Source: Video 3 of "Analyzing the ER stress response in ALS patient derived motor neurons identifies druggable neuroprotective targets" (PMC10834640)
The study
The authors differentiate human iPSCs from healthy donors and ALS patients into mixed spinal cultures (motor neurons, other neurons, some non-neuronal cells), expose them to chemicals that disturb the endoplasmic reticulum, and test how the cells respond and whether drugs alter the response.

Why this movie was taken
It is one of three live-imaging files following cultures over time, probably of the healthy control line 1016A. The file has no descriptive caption; the treatment is probably an ER stressor, 1 µM tunicamycin or thapsigargin, but which one is unsure. Single panel, phase contrast, 10x objective, no fluorescent marker, so motor neurons cannot be told from other cells. Cultures were imaged 6 days after plating, once before treatment, then every 6 h for 48 h. The file has 10 frames; no clock or scale bar is evident, and exact frame times are unsure.

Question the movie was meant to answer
What happens, if anything, to the cell bodies and neurites over time under this treatment, and in what sequence?

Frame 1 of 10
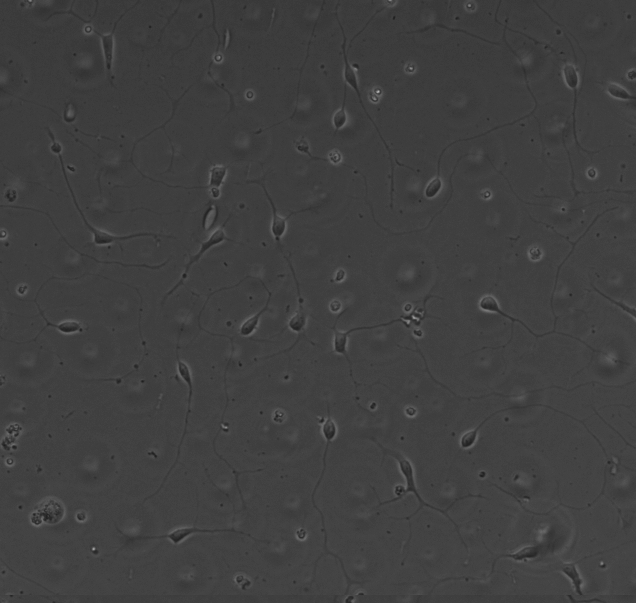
These are human spinal neurons, mixed with some other cells, six days after plating and probably just before the stressor is added. Each neuron keeps a small cell body, where the nucleus and most protein synthesis sit, and feeds long, thin neurites by transport along microtubules. Its ER folds and glycosylates the receptors, adhesion proteins and other membrane proteins that those processes need, and it stores calcium. Tunicamycin would block N-glycosylation; thapsigargin would block the SERCA pump and drain that calcium store. Either way misfolded proteins accumulate and activate PERK, IRE1 and ATF6, which in other cells first slow translation and raise folding capacity, then favour apoptosis if stress persists. The movie tests whether cell bodies or neurites fail, and in which order.

At present most neurons look healthy: their somata are smooth, spindle- or teardrop-shaped and attached, and they hold one or several mostly continuous neurites, many running far beyond the soma and some branching. The culture is sparse, so individual processes can be followed. It already contains rounded, granular bodies and clumps, probably cells that died after plating, and a few neurites carry swellings, so later losses must be judged against this background. Phase contrast cannot show whether any stress pathway is active.

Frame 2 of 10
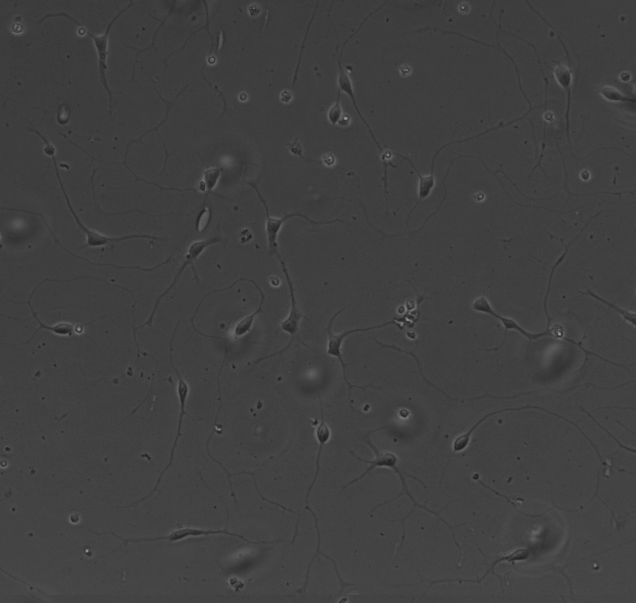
Most neurons still maintain and even extend their processes, so no general collapse has begun in either somata or neurites. One bipolar neuron near the centre-left has pushed a side process farther out, several fine branches look longer, and the multipolar neuron low in the field has shifted its soma and spread more processes. A neuron that was a smooth oval now lies flatter, with an extra process reaching toward a neighbour. This needs membrane supply and microtubule transport, so if the stressor is already present, secretory output and existing protein stores are probably still sufficient.

Another neuron has gained a spindle-shaped thickening at its neurite's branch point; it could be cytoplasm or cargo moving outward, or a second cell migrating along the process. One attached cell near the lower right edge is no longer visible, through death, detachment or migration. Large debris clumps have also gone and loose bodies have moved, probably swept away by the medium change at treatment, so their loss is not evidence of cell clearance.

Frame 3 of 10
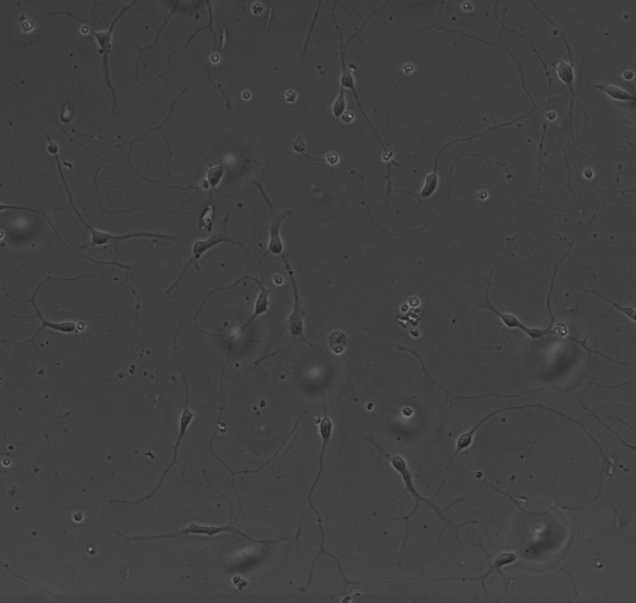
The first clear loss of an attached neuron has occurred, while most neighbours still remodel and move. The centrally placed neuron that had three processes is now a round, granular, blebbed body, and almost all its neurites are gone. Soma and neurites failed within one interval, so their order is unresolved. This fits apoptosis, perhaps through sustained PERK–CHOP signalling, but a single death cannot be separated from background loss.

Elsewhere the cytoskeleton remains active. On the right, the soma has moved more than its own length into the place its swelling held, leaving a process behind, and a swelling now sits farther ahead. This resembles the dilation-then-nucleus sequence of migrating cortical neurons [PMC5532600], though two cells moving as a chain is possible. The oval neuron left of the dead cell has shifted its soma along its own looping process. The low multipolar neuron has withdrawn side processes and elongated along one thick trunk; a neighbouring branch now reaches toward another neuron. Growth and selective retraction therefore coexist, not yet generalized dying-back. One surviving soma near the dead cell looks flatter and more speckled, possibly early stress.

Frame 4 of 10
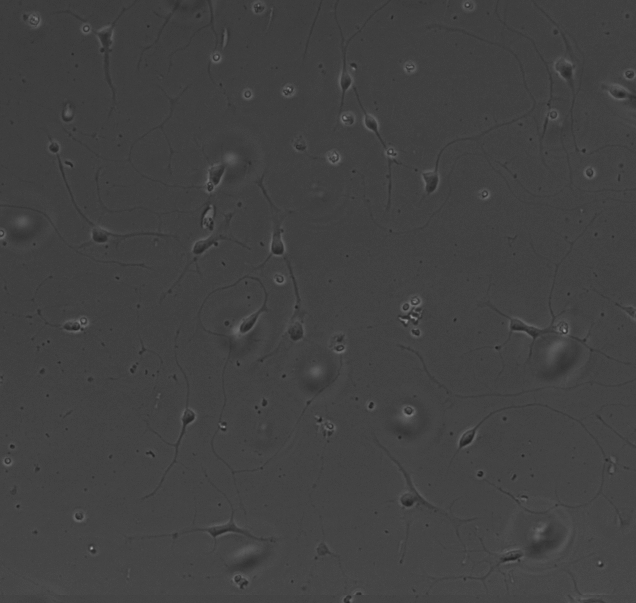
Cell loss is now accelerating, with two more neurons failing. In the lower centre, a long bipolar neuron's smooth soma has collapsed into a small granular cluster, and within the same interval its main neurite has lost most of its contrast, leaving a thin, broken line with a swelling at its branch point. At the left, another soma has shrunk and its long curved processes are broken into short pieces and dots. In the first, soma and neurite failed too close together to order. In the second, neurites are breaking up around a still recognisable soma, so the neurites may be failing first. Both fit apoptosis with caspase- and calpain-driven cytoskeletal breakdown, though the pathway is not visible.

Survivors still run their motors: in the upper centre a soma has probably slid down its own neurite while its partner moved up, and the low multipolar neuron's soma has moved along its trunk and rounded. The oval neuron's far branch has also lengthened toward the cell that died earlier, now shrunken debris. The speckled soma is more compact but attached, so its fate is open.

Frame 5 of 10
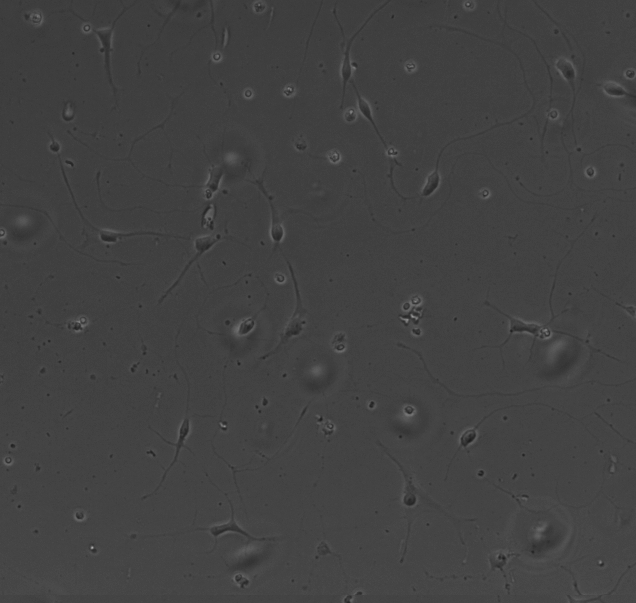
Degeneration is spreading cell by cell. The left-hand neuron that had begun breaking up is now only a granular cluster. Near the lower right, a branched cell has rounded into a granular body with beaded, broken processes, so soma and neurites failed within one interval. The oval neuron's looping process has become thin and discontinuous while its shrunken soma remains recognisable; its far branch, which had been lengthening, has pulled back behind a spindle-shaped swelling. The lower-right arching neuron keeps a rounder, still bright-edged soma, yet its arch has thinned along its whole length and faded most at the far end. These two suggest neurites can fail first, probably as microtubule transport stops and calpains or caspases cut the cytoskeleton.

Survivors still remodel: in the upper centre, one neuron's lower process has bent toward a neighbour, whose soma has elongated. The speckled soma has spread into a spindle, which weakens my reading of early stress. This staggered loss fits cells crossing an apoptotic threshold at different times, but this movie alone has no untreated comparison, so it cannot be attributed to ER stress.

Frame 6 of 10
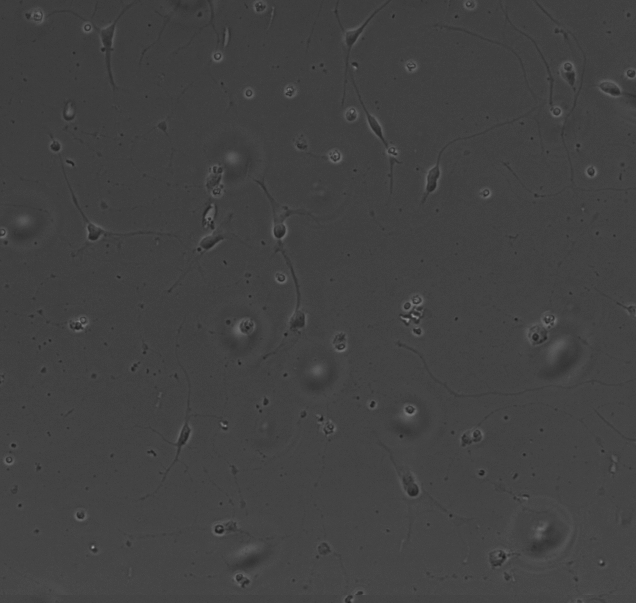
Cell death has become widespread, with about six neurons collapsing within one interval, some well branched one frame earlier. The right-hand multipolar neuron is a rounded granular body without its arbor. A multipolar neuron near the bottom edge is a granular remnant with one faint long process, a cell above the central neurons has broken into granules, and the upper-right teardrop cell has shrunk and blebbed. Such rapid rounding fits late apoptosis, probably with caspases cutting the actin and tubulin scaffold and adhesions failing, though phase contrast cannot identify the death pathway.

The oval neuron, whose loop was already breaking, has now rounded too, so its neurite failed first. The lower-right arching neuron follows the same order: its arch had thinned one frame earlier, and now its soma has collapsed into lobes and only a faint beaded arch is left. Fine processes have also vanished beside surviving somata: the upper-centre contact has broken and its neighbour keeps only a short trailing process, suggesting retraction or failing supply.

Remodelling has not stopped: the upper soma of the upper-centre pair has moved away along its process, and the upper cell of the central pair, linked to the formerly speckled neuron, has thickened a side branch, so some survivors retain cytoskeletal control.

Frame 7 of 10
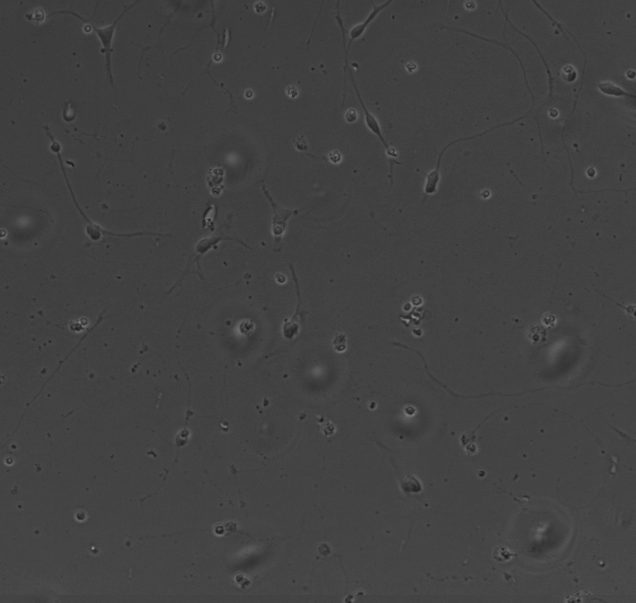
Degeneration is now reaching neurons that still held organised arbors one frame ago. The lower-left multipolar neuron has condensed into a small granular body and lost its side branches, while its main process survives as a thin, uneven strand, so here the soma leads. The low multipolar neuron, near the low centre, has also rounded and lost most of its lower processes. At the upper right, the shrunken teardrop cell is now a compact, rounded two-part body. These changes fit apoptotic contraction with cytoskeletal dismantling, although secondary necrosis could look similar.

The central pair has failed together. The process between the somata has lost continuity, and the lower cell has rounded. The upper soma, smooth one frame ago, is now a flat, granular triangle holding one bright round vesicle, and most of its side branch is gone. The loss of its refractile edge suggests that it has died while still attached rather than merely retracted.

Survival remains uneven: the upper-left neuron is largely unchanged, and the neuron left of the central pair has reshaped its processes around a smooth soma. A long, thin process newly visible at the left may have grown or moved in from outside, but its soma is not identifiable.

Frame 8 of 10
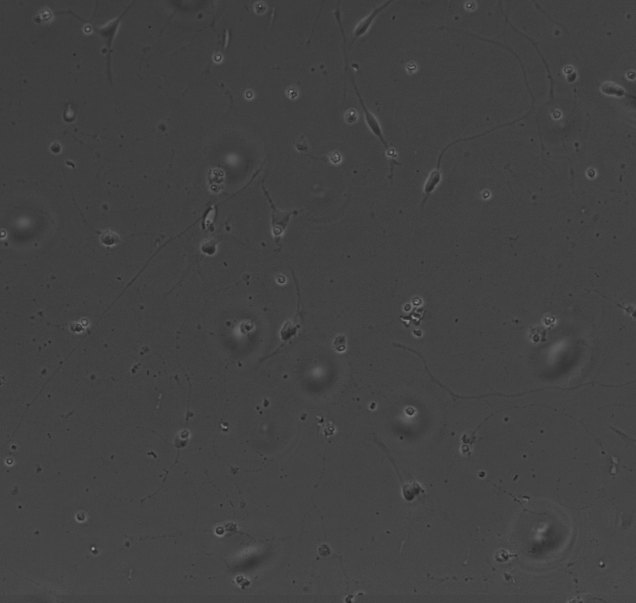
Degeneration now takes two of the best-preserved neurons, while one process still grows rapidly. The left bipolar neuron has become a round, granular body and lost nearly all of both long processes within one interval. The neuron left of the central pair, smooth and branched last time, has rounded up, with only faint traces of its former branches. In this second cell the soma seems to contract while thin neurite remnants stay attached, fitting apoptotic actomyosin contraction and cytoskeletal breakdown. At the upper right, a long neurite has largely disappeared.

The long process at the left has advanced roughly eight to nine soma lengths past the dying neurons, strengthening the growth reading, so its still unidentified cell probably retains microtubule assembly, transport and membrane supply. The collapsed upper cell of the central pair has kept its outline without remodelling, as expected of a dead remnant. By contrast, the upper-right arching neuron keeps a smooth oval soma and an intact arch, and the upper-centre spindle neurons also persist, so vulnerability remains strongly cell-specific.

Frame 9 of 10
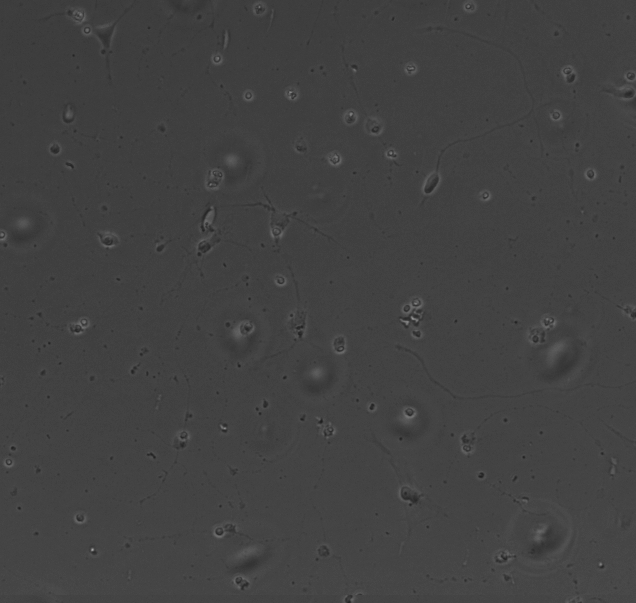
Degeneration now takes the upper-centre neurons, showing that their persistence was only a delay. The lower spindle has become a round granular body, and its main process has all but gone within one interval. The upper soma has left its site; it had been moving outward, so migration out of view is possible, but the processes it left are beaded and broken, which favours death with detachment. In the lower central cell, the rounded soma has broken into a granular patch while two thinned processes persist, fitting late apoptosis or secondary necrosis and soma breakdown before complete neurite loss.

The long growing process is no longer visible along most of its former path, where a small dark teardrop body now lies, so its advance did not secure lasting stability. Two long processes now run from the flat triangular remnant of the upper central cell. New outgrowth from that collapsed cell is unlikely; the far part of the growing process has probably turned or been displaced across it. The upper-right arching neuron and the upper-left neuron remain intact, and the right-edge cell has moved farther toward the edge, trailing a process, so their adhesion and cytoskeleton probably still function.

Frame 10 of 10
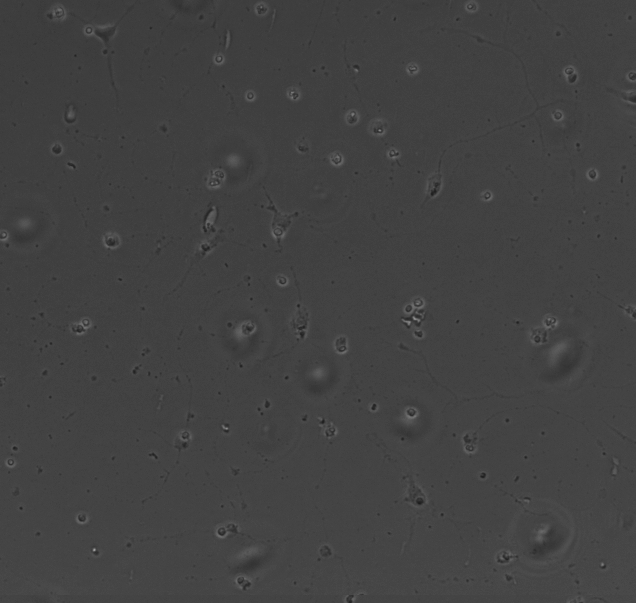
Degeneration now reaches the upper-right arching neuron, one of the last with a smooth soma. Its soma has become shrunken, irregular and granular while most of its arch remains, thinner and uneven, with a swelling behind the former tip that suggests retraction. Here soma failure clearly precedes complete neurite loss. The two long processes that crossed the flat triangular remnant have shrunk to short stumps and beads while the remnant itself barely changes, which fits a dying neurite lying over it. The long process right of centre, with no visible soma, has thinned and fragmented, with a swollen end; its microtubules are probably being dismantled. At the left, the small teardrop body on the growing process's former path has broken into specks. The low multipolar neuron's rounded soma has flattened into a granular patch.

The upper-left neuron stays intact and has lengthened its lower process, so growth remains possible; the right-edge cell is almost out of view.

Overall, remodelling gave way to asynchronous, nearly culture-wide degeneration, without one soma–neurite order. This fits apoptosis under unresolved ER stress, but with no untreated control or death marker in this movie, neither cause nor pathway is established.

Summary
Spinal neurons keep long neurites alive by exporting folded membrane proteins from the soma and carrying cargo along microtubules, so lasting ER failure should threaten both. Times assume about 6 h per frame; frame 2 is 0 or 6 h after treatment. In frames 1–2 most neurons were smooth, attached and extending processes. The first clear death came in frame 3 (about 6–12 h), while neighbours still moved their somata and remodelled. Losses accumulated in frames 4–5 (12–24 h). The largest wave came by frame 6 (24–30 h), when about six neurons collapsed within one interval. In frames 7–9 (30–48 h) previously well-preserved neurons rounded and lost their arbors. By frame 10 (48–54 h) granular bodies and broken neurites dominated; of about two dozen attached cells, only the upper-left neuron and one cell leaving at the right edge still looked intact.

Of the two companion movies, one keeps most of its somata and neurites over the same ten frames, so imaging and culture alone need not cause this loss; the other degenerates as this one does. Their treatments are unlabelled, so which is the control is a guess. Apoptosis under unresolved ER stress fits, but is not shown.

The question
The movie answers partly. It clearly shows remodelling followed by staggered, nearly culture-wide degeneration of both somata and neurites (frames 1, 3, 6, 8 and 10). It shows no single order. Neurites failed first in the left neuron (frame 4), the oval neuron and the lower-right arching neuron (arbor thinned in frame 5, soma collapsed in frame 6). The soma failed first in the lower-left neuron (frame 7), the lower cell of the central pair (frames 7–9) and the upper-right arching neuron (frame 10), whose main processes outlasted soma collapse. Others, including the first death and the lower-centre bipolar neuron (frame 4), lost both within one interval, so 6 h sampling hides their order. Treatment identity, ER stress, death pathway and motor neuron identity cannot be judged, and without a confirmed untreated control the cause remains open.

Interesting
First, two modes of neurite loss appear. The lower-right arch thinned before its soma collapsed, then stayed as a faint beaded trace for about 24 h (frames 6–10), probably uncleared residue rather than a surviving axon. The upper-right arch was still largely continuous after soma collapse. Axon dismantling may therefore run partly separately from soma death. In sensory neurons deprived of NGF, axons were strongly protected only when caspases were blocked and SARM1 was absent together [PMC12846840]. I am confident of the two patterns, not the mechanism. Test with faster imaging, calcium or NAD sensors, and SARM1 loss with and without caspase inhibition.

Second, some rounded cells later became flat granular patches (lower central cell, frames 8–10; low multipolar neuron and the cell left of the central pair, frame 10). This could be secondary necrosis of uncleared apoptotic cells; partial respreading is possible. My confidence is moderate. Test with live annexin V, a caspase reporter and propidium iodide.

Third, a long process crossed the left side by frame 8, among dying neurons; by frame 9 its rear part was gone and its far part probably lay across a collapsed cell, and by frame 10 only fragments remained. It could be stress-resistant outgrowth that then failed, or a migrating or displaced cell. My confidence is low. Test with sparse membrane labelling, lineage markers, frequent imaging and untreated controls.

